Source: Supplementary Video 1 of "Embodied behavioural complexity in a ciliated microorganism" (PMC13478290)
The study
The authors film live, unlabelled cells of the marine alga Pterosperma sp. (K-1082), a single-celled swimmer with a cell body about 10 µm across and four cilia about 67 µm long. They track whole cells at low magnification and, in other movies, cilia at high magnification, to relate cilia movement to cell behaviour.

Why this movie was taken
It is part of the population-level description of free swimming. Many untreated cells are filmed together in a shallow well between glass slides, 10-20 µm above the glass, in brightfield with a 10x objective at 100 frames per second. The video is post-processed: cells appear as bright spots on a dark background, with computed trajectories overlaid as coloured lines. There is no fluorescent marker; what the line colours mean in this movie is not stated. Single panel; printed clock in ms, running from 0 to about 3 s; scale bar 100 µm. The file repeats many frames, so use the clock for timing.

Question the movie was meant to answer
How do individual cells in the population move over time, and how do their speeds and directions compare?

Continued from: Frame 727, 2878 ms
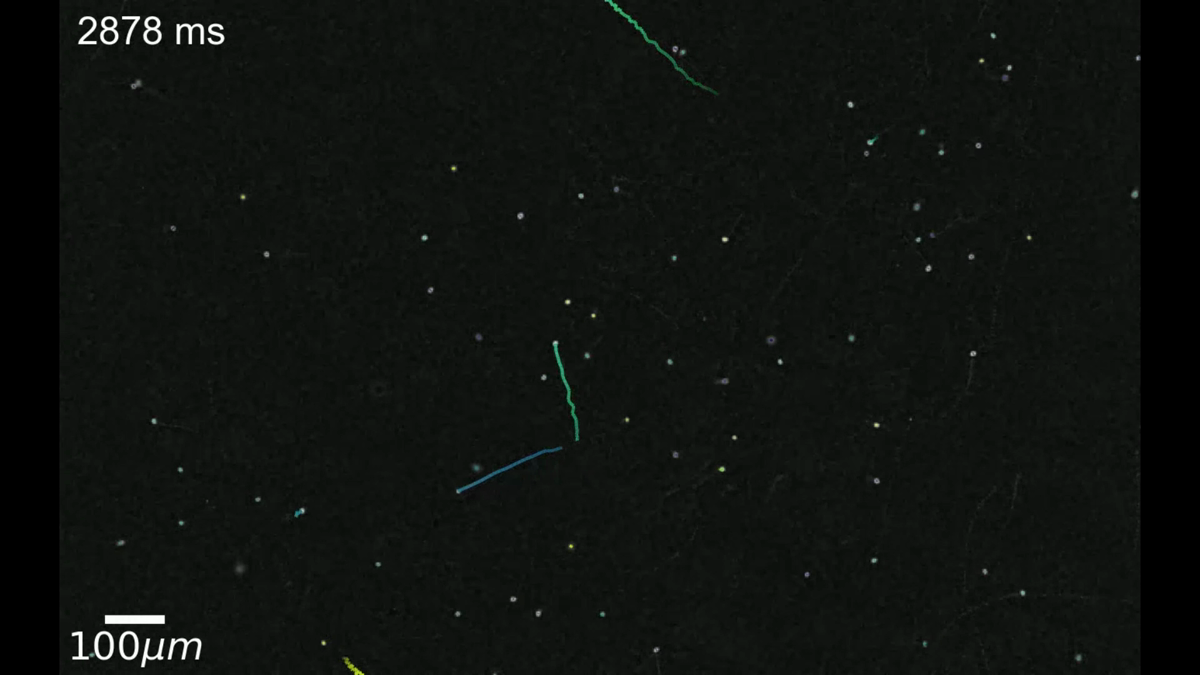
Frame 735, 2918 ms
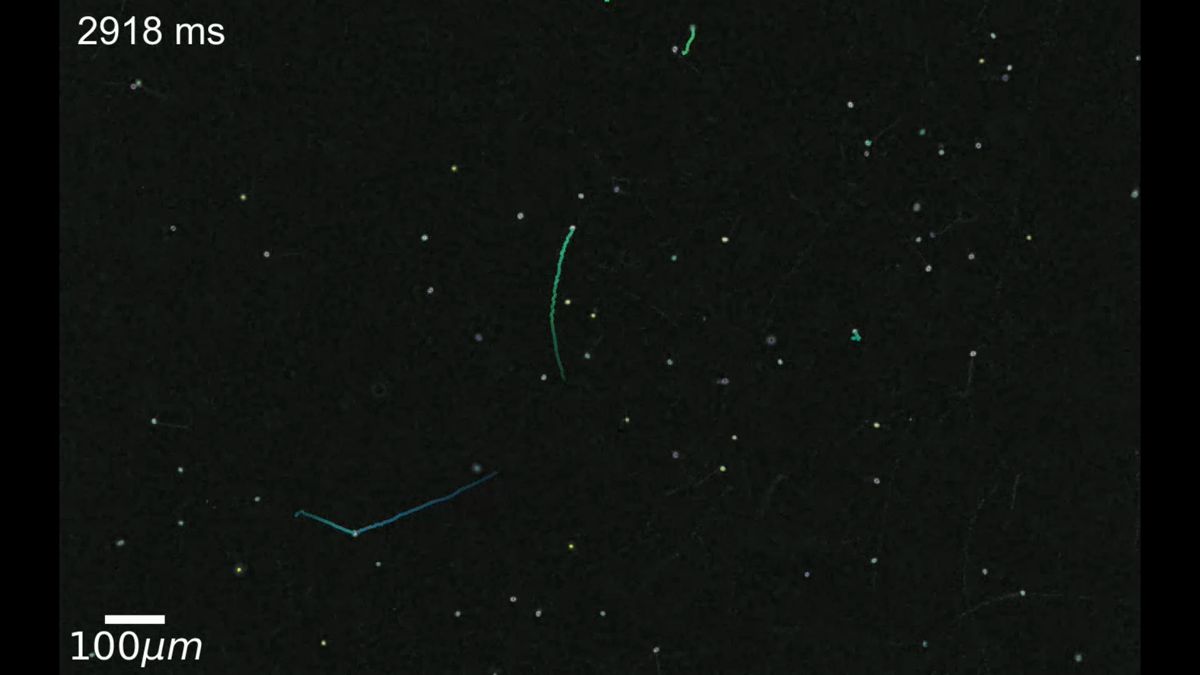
Two swimmers converge almost head-on while three resting cells stir independently. One of the diverging pair weakens from about 6 to 3 mm/s by the clock. A cell starting a slow dart ahead of it, while still some 250 µm away, hesitates near 1 mm/s, then reaches about 4 mm/s as the gap closes to one cilium's length. By 2918 ms the two overlap, so ciliary contact is plausible, but they may lie at different depths and their last steps are uncertain. The other member of the pair slows from about 5.7 to 4.2 mm/s on a steady arc with a fine returning ripple, passing about 25 µm from a resting cell that stays put.

One cell of the resting pair passed by the wavy swimmer launches after 2908 ms, near 4.6 mm/s. The pass came about 60 ms earlier on the clock, too long for the touch or wake itself to be acting, so a delayed response, stimulation by its partner or a spontaneous start all fit.

Elsewhere, one cell makes a hook of about 10 µm, and a blurred one sharpens almost in place, probably shifting depth.

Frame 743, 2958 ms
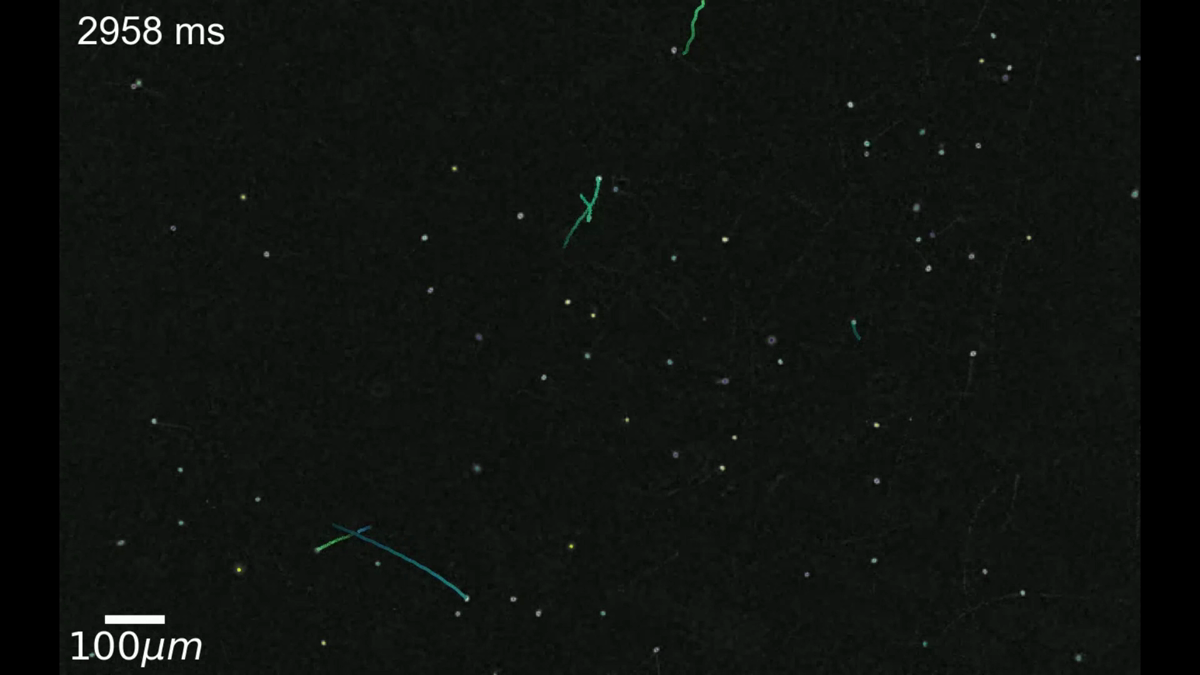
A passing swimmer and a resting neighbour give another tightly timed case for an encounter-triggered start. The arcing member of the diverging pair slows from about 3.6 to 2.7 mm/s by the clock. At 2938 ms it is within about 25 µm of a cell still at rest. By 2948 ms that cell has moved nearly 30 µm in roughly the opposite direction, across the passer's fresh path, so wake drag alone is unlikely. Ciliary touch probably provoked its own stroke, though coincidence remains possible. As in the neighbour start at 1658 ms, movement begins in the same displayed step as the pass, unlike the delayed starts seen elsewhere. It then weakens to about 1.5 mm/s, as the passer fades to about 1 mm/s.

The head-on swimmers most likely cross without turning back: steady headings and unequal speeds favour this, although a track label changes at the overlap. One quickens to nearly 6 mm/s, then curves gently and eases to about 5, passing resting cells at about 30 µm without starting them. The other fades from about 2 to 0.9 mm/s.

The wavy dart leaves the field while its partner stays parked.

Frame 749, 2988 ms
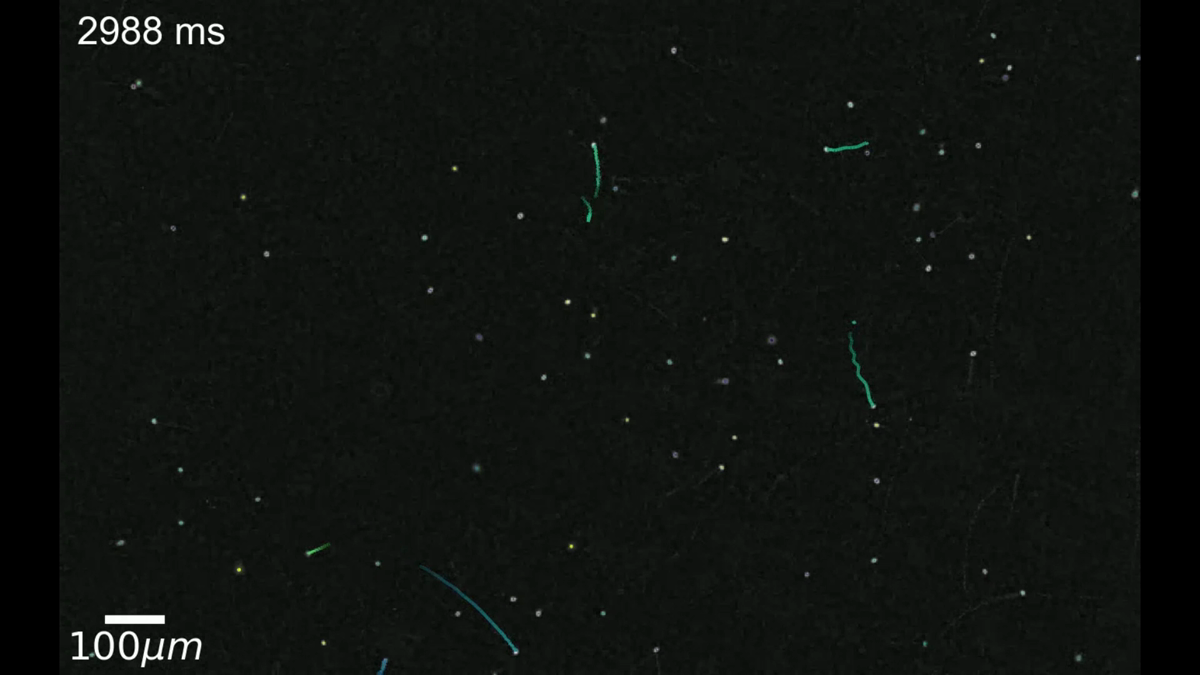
Two resting cells launch while older runners weaken, and the latest encounter probably has a second phase. The cell that made the small hook starts after 2958 ms and reaches about 5, then 6.4 mm/s on a wavy path, so thrust keeps building over at least two sampling steps. Its hook may have been a ciliary rearrangement before launch, but another hooking cell settled, so hooks do not reliably predict starts. One of a close pair leaves after 2968 ms, reaching about 4.5 mm/s. Its partner, 16 µm away, stays put, and no swimmer is nearby.

The cell apparently triggered by the passer probably reverses. An untracked body runs up the passer's path near 5-6 mm/s, overtaking it by 2988 ms, although the overlap leaves identity uncertain. The slower cell continues near 2 mm/s.

The curving head-on swimmer drops from about 4.8 to 2.5 mm/s, passing resting cells without starting them; the other fades to about 0.5 mm/s. Neighbours can evidently accompany starts, but state and timing remain individual.

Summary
Pterosperma swims with four long cilia. Because viscosity stops a cell almost immediately once thrust ends, its path closely reports ciliary driving. Of roughly 75-80 visible cells, more than half stay parked throughout, from 0 to 2988 ms on the clock. A few at a time break out in darts covering tens to hundreds of micrometres. The swimmers turn over: early runners have parked by 898 ms, three run at 1778 ms, and new ones start up to 2988 ms. Some cells build speed after launch (768 and 2988 ms), and many fade through intermediate speeds, so thrust probably varies within a burst. Others cut out abruptly, as at 478-518 ms. Sharp turns and reversals suggest that cells rearrange their cilia or beat. Beating cilia are not resolved, but some resting cells carry a faint line of about a cilium's length, probably cilia held out still. Some starts occur with no visible neighbour, while others follow an encounter, so both internal and contact-related initiation are plausible.

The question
The movie answers this partly. Cells alternate between long rests and darts. By the printed clock, projected speeds range from near zero, through 0.4-1 mm/s creeping, to common runs of 2-5 mm/s and peaks near 7 mm/s (1668 and 2868 ms). These values are probably too high. Tracks wobble about twice within one 10 ms step, which 100 frames per second cannot record, and a swimmer in the study's high-magnification film moves at about 0.6 mm/s, wobbling about 80 times a second. Displayed steps near 100 ms would reconcile the two, making peaks about 0.7 mm/s and the record about 30 s. Relative speeds remain usable. Headings differ widely, with no obvious common direction: neighbours diverge by about 100° at 2868 ms, arguing against bulk drift. Paths include nearly straight runs, arcs (1778 ms), wavy darts (2988 ms) and sharp turns (2658 ms). Movement in depth, missed or switched tracks and field edges also prevent a reliable population distribution. The meaning of the track labels is unstated.

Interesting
1. Resting cells start in the same displayed step as a close pass (1658 and 2948 ms) or together with a neighbour (2858 ms), perhaps as a touch- or flow-triggered escape. Other starts trail a pass by several steps (388, 1198 and 2918 ms), and many passes trigger nothing. In another marine alga, contact with one flagellum can trigger a start only above a threshold force (PMC7616082). Confidence is moderate at best. Comparing start rates after passes with time-shuffled controls, then touching single cells with a micropipette while imaging cilia, would test this.

2. Fading need not end a run. Swimmers turn or double back and leave far stronger: about 2 to 7 mm/s by the clock at 1648 ms, and 1.4 to 4.8 mm/s after a 95° turn at 2658 ms. Reorientation and renewed thrust may belong to one ciliary programme. Confidence is moderate for the pattern, low for mechanism. Three-dimensional tracking with high-speed cilia imaging could separate beat frequency, stroke shape and ciliary arrangement.

3. Several cells make a small hook before swimming (678, 978, 1618 and 1968 ms, and before 2988 ms), whereas another settles after hooking (2748-2798 ms). Hooks may be ciliary rearrangements or failed starts; Pyramimonas octopus likewise leaves rest through a brief abrupt beat change (PMC7616082). Confidence is low to moderate. High-magnification filming across rest-to-swim transitions, with altered external calcium, could test this.

